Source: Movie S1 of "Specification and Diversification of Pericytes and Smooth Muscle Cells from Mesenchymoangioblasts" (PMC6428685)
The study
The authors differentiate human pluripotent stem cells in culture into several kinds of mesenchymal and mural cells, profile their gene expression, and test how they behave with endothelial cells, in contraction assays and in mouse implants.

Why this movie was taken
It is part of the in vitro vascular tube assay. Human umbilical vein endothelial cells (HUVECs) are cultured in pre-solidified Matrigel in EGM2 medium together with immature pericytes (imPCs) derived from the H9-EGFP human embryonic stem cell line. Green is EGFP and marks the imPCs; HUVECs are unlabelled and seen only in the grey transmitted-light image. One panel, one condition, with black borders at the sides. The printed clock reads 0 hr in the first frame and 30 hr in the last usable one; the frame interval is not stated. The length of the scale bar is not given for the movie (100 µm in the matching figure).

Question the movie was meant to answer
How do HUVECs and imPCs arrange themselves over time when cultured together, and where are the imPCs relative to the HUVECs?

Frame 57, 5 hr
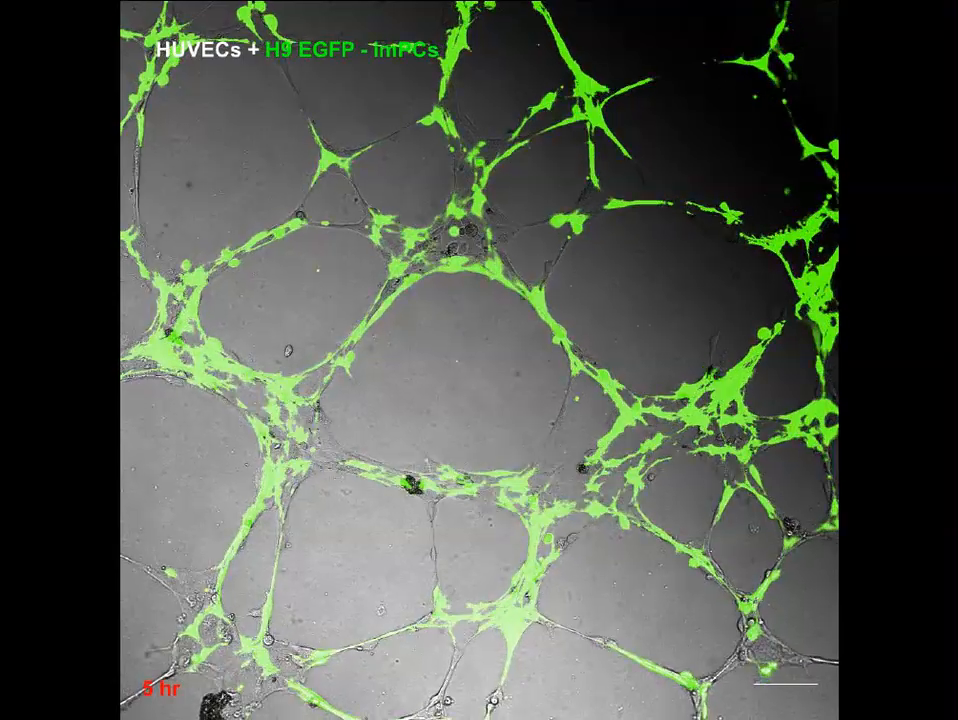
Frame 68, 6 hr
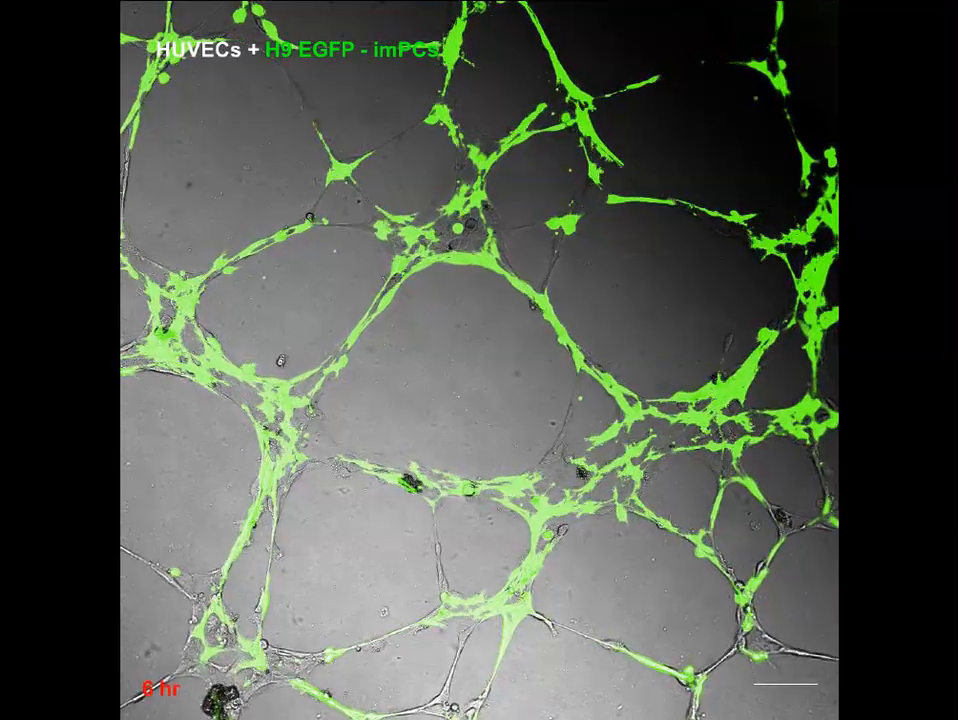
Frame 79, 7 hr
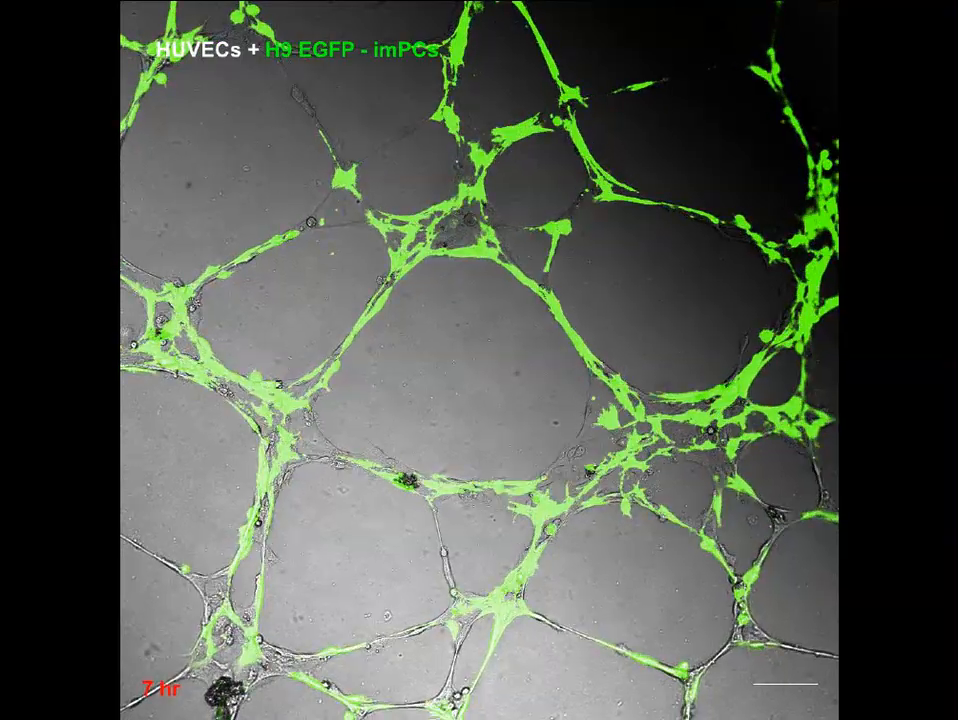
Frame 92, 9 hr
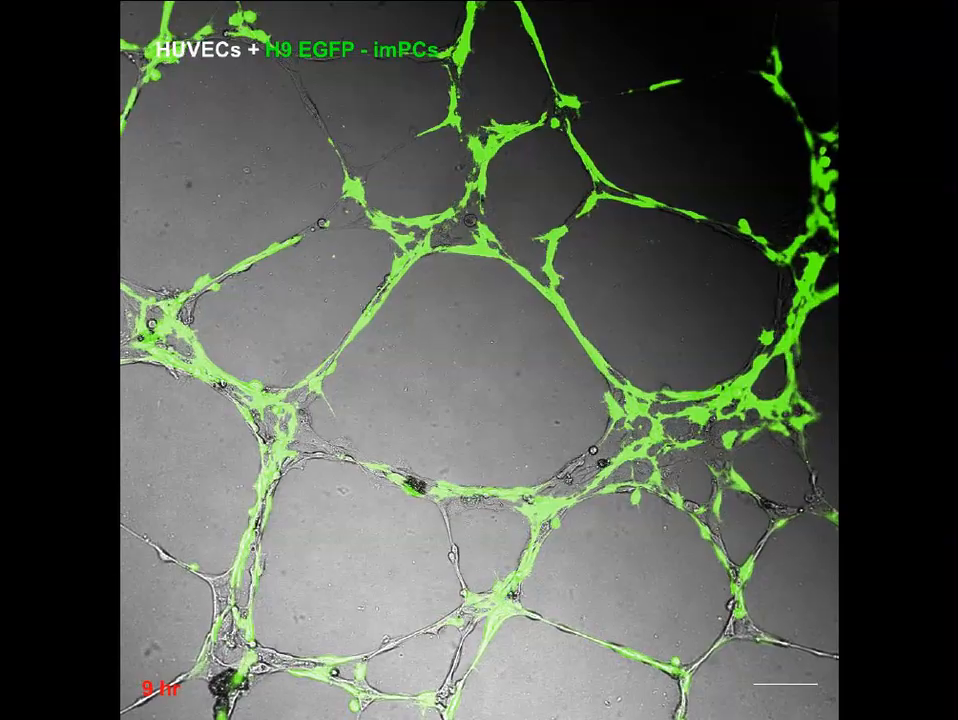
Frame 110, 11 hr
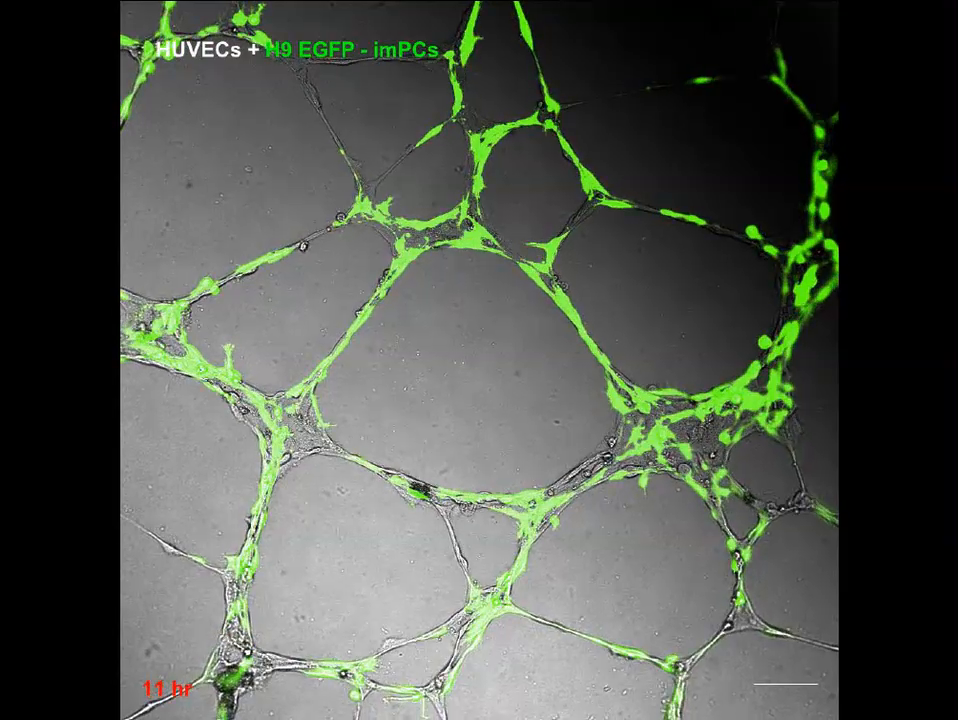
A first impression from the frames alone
ImPCs cross gaps as transient pathfinders, and bare unlabelled strands are clearer along the same routes afterwards. Two sites share a sequence. At the short wall, only a faint strand is visible at 5-6 hr. A compact imPC extends along it, bridges it by about 9-10 hr and retreats to the sloping cord by 11 hr. The strand it leaves looks stronger and double, and it persists as a polygon side. Above, an imPC process from the star-shaped group appears as an isolated short spindle by about 7 hr, lies progressively farther along the gap to about 11 hr, then fades. A thin unlabelled strand is seen along roughly that route from about 12-15 hr and again after 18 hr. imPCs may reinforce endothelial tracks by pulling, aligning matrix or drawing HUVECs along, so their role could be larger than the final bare cords suggest. Guidance by pre-existing HUVEC strands is the simpler reading, and transmitted light is dim here.

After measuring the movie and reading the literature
Strands sharpen with or without pericyte passage
Green pericyte-like cells cross two gaps that later show clearer unlabelled strands, but one strand was there hours before, and three strands that such cells hardly or never touched became clearer too, so passage is not needed.

What the claim most needs, an effect of imPCs on HUVEC strands, cannot be tested here: HUVECs and matrix are unlabelled, nothing is ablated, and there are two crossings. The reader's own refutation test, strands without passage clearing equally, can be run, and it goes against the pathfinder reading.

Both crossings are real. At the short wall an unlabelled strand is already there at frame 14 with the imPC on it, and it narrows before the cell stretches along it. Contrast is 0.30 at frame 57 and 0.68-0.87 afterwards, but the line is 2 px wide after against 3 px before. The imPC is still in the wall at frames 110-126, later than the reader says.

At the upper gap the 'process' is probably a separate imPC, round in the gap at the start. It travels right and docks on the far cord by about frame 160; its dimming is at least partly defocus. Unlabelled elongated bodies then occupy the line. One is uncovered behind the spindle, one enters from the left node, rounds up and apparently divides. So this strand is a file of cells, most simply HUVECs.

Here the evidence partly favours the reader. In the vacated stretch contrast is 0.06-0.08 at frames 85-98 and reaches 0.67 at frame 130. Injected lines show that a strand of amplitude 0.10 would have been detected, and mostly one of 0.06. The measured values sit slightly above the local null, so a faint earlier thread is possible, but a strong one is excluded.

Three of three control strands also clear between frames 57 and 139. Two carry green in 0 of 58 sampled frames (0.07 to 1.49 in Movie S1; 0.11 to 0.36 in Movie S3); the third, touched in 10% of frames, goes from 0.15 to 0.38. Two of the three fall again by frame 172, so the rise is not steady. In Movie S3 a bare strand runs ahead of one green process. The paper's HUVEC-only row shows faint strands at 10 h and crisp ones at 24 h. Sharpness rises across the left field, so part is optical.

Clearer strands are therefore not evidence of reinforcement by imPCs. That imPCs follow HUVEC strands is shown at one of two sites. Alignment along tubes is in the paper, and independent pericyte migration along endothelium is in PMC6770602. What remains is one unreplicated sequence at the upper gap.

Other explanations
1. imPC as pathfinder that HUVECs follow. For: site 2 order, spindle first, unlabelled cells after; no strand of amplitude 0.10 or more at f85-98. Against: site 1 strand pre-exists; 3 of 3 controls rise without it; 1 event. About 15% at site 2, under 5% at site 1.
2. Optics only. For: sharpness rises across the left field, right-hand green defocuses. Against: unlabelled bodies move, enter and round up. A contributor; about 5% as sole cause.
3. The grey line at site 2 is the imPC's retraction fibre or dim tail. For: continuous with the tail, bright green dot at its rear f91-116. Against: cell-like swellings, one rounding up. About 8%, mostly for the earliest thread. An imPC that lost EGFP cannot be excluded.
4. Shared tension or aligned matrix guides both cell types. For: an opposing green process and grey specks lie roughly on the same line f42-92. Matrix is not imaged, so untested; compatible with the kept claim.

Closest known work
Nearest, PMC6770602 (opened, passages): live aortic-ring imaging; pericytes join sprouts after the endothelium and migrate independently along it. Same: pericytes moving along endothelial structures. Differs: 3D mouse explant, no gap crossing.
PMC6173884 (opened, passages): pericyte nanotubes bridge vessels and sprouts in fetal brain and glioblastoma; discusses pioneering pericytes forming strands between capillaries. Same: the pathfinder idea. Differs: fixed tissue.
PMC11219904 (opened, passages): videos of GFP pericytes recruited to forming endothelial tubes in collagen. Differs: no transient crossing.
PMC5691060 and PMC12321763: abstracts only, not opened.
Left as new: one unreplicated live sequence at site 2 in Matrigel, with no shown cause.

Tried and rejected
My first reading that a strand as faint as 0.06-0.08 would be lost at site 2 was wrong: injected lines of amplitude 0.06 are mostly detected, though the test patches lie in somewhat brighter field than the route. Route scores at f40 and f79 (1.10, 0.39) are contaminated by green. Kymograph before frame 80 and right of x about 680 is dominated by compression blocks and green edges. C2 at f57 is near the frame edge with an unreliable width (10 px); C3 at f92 likewise (7 px). Manual endpoints, searched over +/-8 px, make single values rough. Scale bar detection failed, so no micrometre speeds. Frames after 177 not compared because of the cut. Searches gave no closer live case.

